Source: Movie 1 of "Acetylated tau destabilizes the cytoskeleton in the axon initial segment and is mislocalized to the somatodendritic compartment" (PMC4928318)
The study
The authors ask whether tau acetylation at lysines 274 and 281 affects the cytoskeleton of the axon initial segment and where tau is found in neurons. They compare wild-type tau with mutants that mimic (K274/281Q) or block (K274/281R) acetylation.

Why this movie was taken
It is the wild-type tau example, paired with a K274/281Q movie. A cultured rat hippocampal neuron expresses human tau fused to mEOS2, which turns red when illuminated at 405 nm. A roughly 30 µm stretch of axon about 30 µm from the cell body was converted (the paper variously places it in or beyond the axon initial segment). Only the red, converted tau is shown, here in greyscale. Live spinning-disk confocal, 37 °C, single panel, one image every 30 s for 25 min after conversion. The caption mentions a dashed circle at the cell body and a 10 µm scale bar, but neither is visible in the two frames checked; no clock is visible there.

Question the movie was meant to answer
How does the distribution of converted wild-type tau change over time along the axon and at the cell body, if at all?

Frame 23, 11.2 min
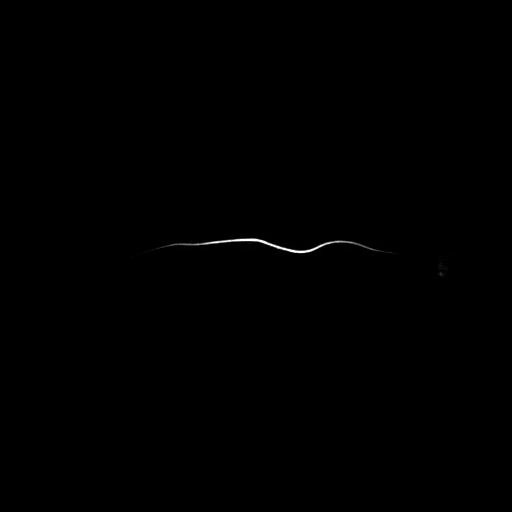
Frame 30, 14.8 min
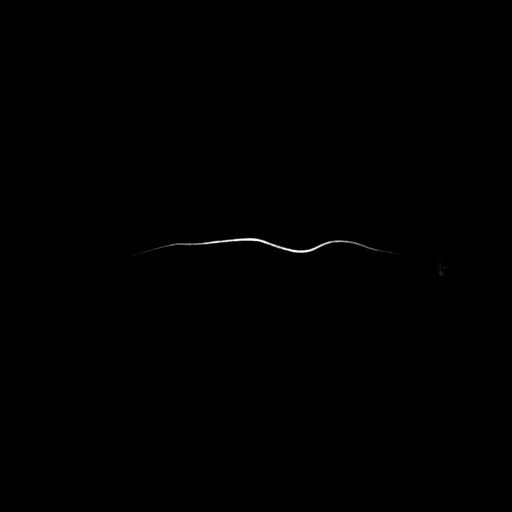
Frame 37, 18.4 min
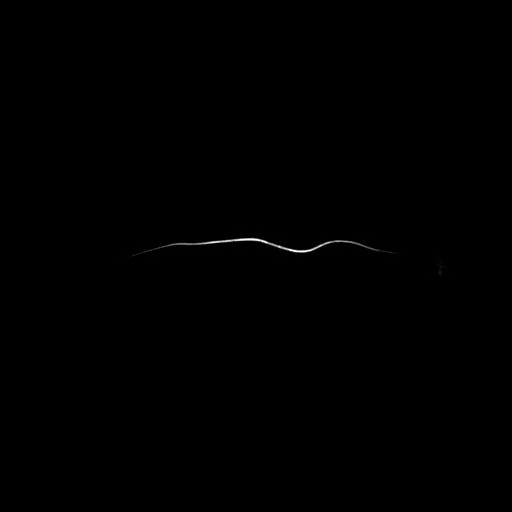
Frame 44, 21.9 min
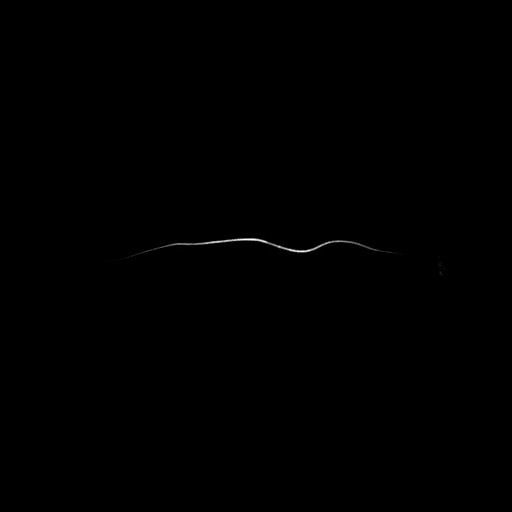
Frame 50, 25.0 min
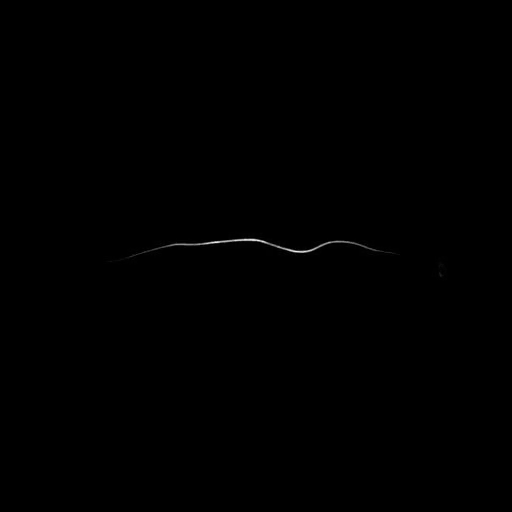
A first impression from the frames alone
Stationary step in converted tau on the way to the soma, located at a bend in the axon. Seen: tau signal falls to about a quarter to a third within a short length. The fall stays in one place from about 8 min to the end, and tau is present on both sides. The main tail had already seemed to end here by about 5 to 8 min. The notes do not mention that the step lies where the axon changes direction. Inference: the bend could mark a local change in calibre, microtubule bundle, adhesion or height, or the edge of the axon initial segment. A pure diffusion barrier should raise tau before the step as long as supply continues, yet no peak builds there. Fewer binding sites or a thinner axon therefore fits at least as well as hindered passage.

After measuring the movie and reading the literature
Fixed dim step in labelled tau near soma
In one neuron, labelled wild-type tau creeping toward the cell body drops to about a third of its displayed brightness at one fixed place in the axon, but this compressed single-channel movie cannot tell a thinner, tau-poorer or defocused stretch of axon from a barrier to tau.

Not testable here, and decisive: green tau, a volume marker, an AIS marker or a z-stack in this same axon. What follows is one tauWT cell (1 of 1) in a compressed, single-channel file.

Seen: converted tau spreads both ways. On the way to the soma its signal falls from 132 to about 56 units within six pixels (about 1.6 um if the converted segment is 30 um), then holds a low plateau before fading. The steepest point stays at x=376-378 from frame 9 to the end, several times steeper than just upstream. The observation is confirmed. The 'third' is a displayed ratio: background is clipped to zero, and models allowing for that need a true drop only to about 0.68.

The step is not special to the soma side. The same axon has four other fixed steps, three of them distal. Movie 2, a tauKQ cell, has a sharper fixed step on its distal side, about where the axon kinks or branches, and no comparable step toward the soma, although the test loses power close to the soma. Fixed steps thus occur in 2 of 2 movies, somaward strong ones in 1 of 2.

Compression sharpens edges: the step starts on an 8-pixel block edge. But smooth synthetic axons kept 0.56-0.61 of the signal across the site after encoding, against about 0.3 here, and a planted step was recovered in place. Codec alone is unlikely, not excluded.

Cause is untested. A lower-capacity axon and a partial barrier fit equally (RMSE 9.47 and 9.52; uniform 15.74). An earlier fit with a restricted diffusion constant is superseded. The first reader's argument that a barrier must build a peak fails, since the barrier model needs none. Against my preferred reading, below-step signal rises late to 1.11 while upstream falls to 0.91; capacity predicts 0.93, barrier 1.00. The bend is a poor explanation: step size does not follow curvature (r=-0.06), although saturation weakens that test and Movie 2's step is near a kink.

The paper plots soma and distal axon only; Fig. 5 appears to show another tauWT cell; Fig. 4 and the supplement show nothing on this. Retention of tau in the axon is its premise and older work, and uneven tau along axons is known. I commit to a local capacity, calibre or focus difference at about 60%, a partial barrier at 17%, codec alone at 13%. Interest is low.

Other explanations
1. Partial barrier to tau, about 17%. For: fits as well as capacity (9.52 vs 9.47; both together 9.43); late rise of below-step signal nearer to it. Against: fixed steps also on the distal side in 2 of 2 movies; no AIS marker. The first reader's argument that a barrier must build a peak is not valid: the barrier model fits this fading, spreading source with no peak. 
2. Codec alone, about 13%. For: step begins at x=376, a multiple of 8; gradients larger at block edges (0.097 vs about 0.05); a synthetic smooth axon gave excess up to 3.5, elsewhere. Against: smooth synthetic axons kept below/above at 0.56-0.61; a planted step was recovered at 377-378; the fall continues inside the block to x=381; 3 of 5 steps within 1 px of the grid is not unusual (p=0.28). 
3. Black level alone, about 5%. It exaggerates the ratio, but a uniform axon with free black level fits poorly (15.7) and subtraction cannot steepen one site. 
4. Axon leaving focus: included in the best explanation, about a third of it. No visible broadening, but clipping would hide it. 
5. The bend itself, under 5%: r=-0.06. Movie 2's distal step does lie near a kink or branch, which counts for it, though branching itself changes calibre.

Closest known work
Nearest opened: the source, PMC4928318: low return of wild-type tau to the soma, read as an AIS barrier; it reports no fixed step. PMC4932628 (opened, passages): tau-mEOS2 photoconversion in axons, and a summary of Li et al. 2011 (tau flows into the axon but not back across the AIS). Li 2011 itself was not available, so a similar profile there cannot be excluded. PMC13619133 (opened, passages): tau forms envelopes, an uneven tau distribution, on microtubules in live neurons; it does not follow converted tau towards the soma in the passages read. PMC8816743 (opened, passages): mitochondria in the proximal AIS and tau sorting; converts mitochondria, not tau. PMC13128492, PMC4962469, PMC6839619: abstracts or openings only. Left as new: only the position and persistence of one step in one cell.

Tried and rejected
Display scaling as sole cause (fixed site; uniform axon with free black level RMSE 15.7). Codec as sole cause (unlikely, not excluded). Bend as cause. Diffusion fits: the first set hit its ceiling on D (capacity 11.6, barrier 10.9, uniform 21.8) and is superseded by a check with D free (9.47, 9.52, 15.74): no discrimination. Lag test: best lag 4 frames across the step, 3 frames over a similar upstream distance, so little extra delay. My first Movie 2 test covered only part of the somaward tail; the wider one found a strong distal step that I had missed and showed low sensitivity near the soma. Green-tau check not possible for this cell.

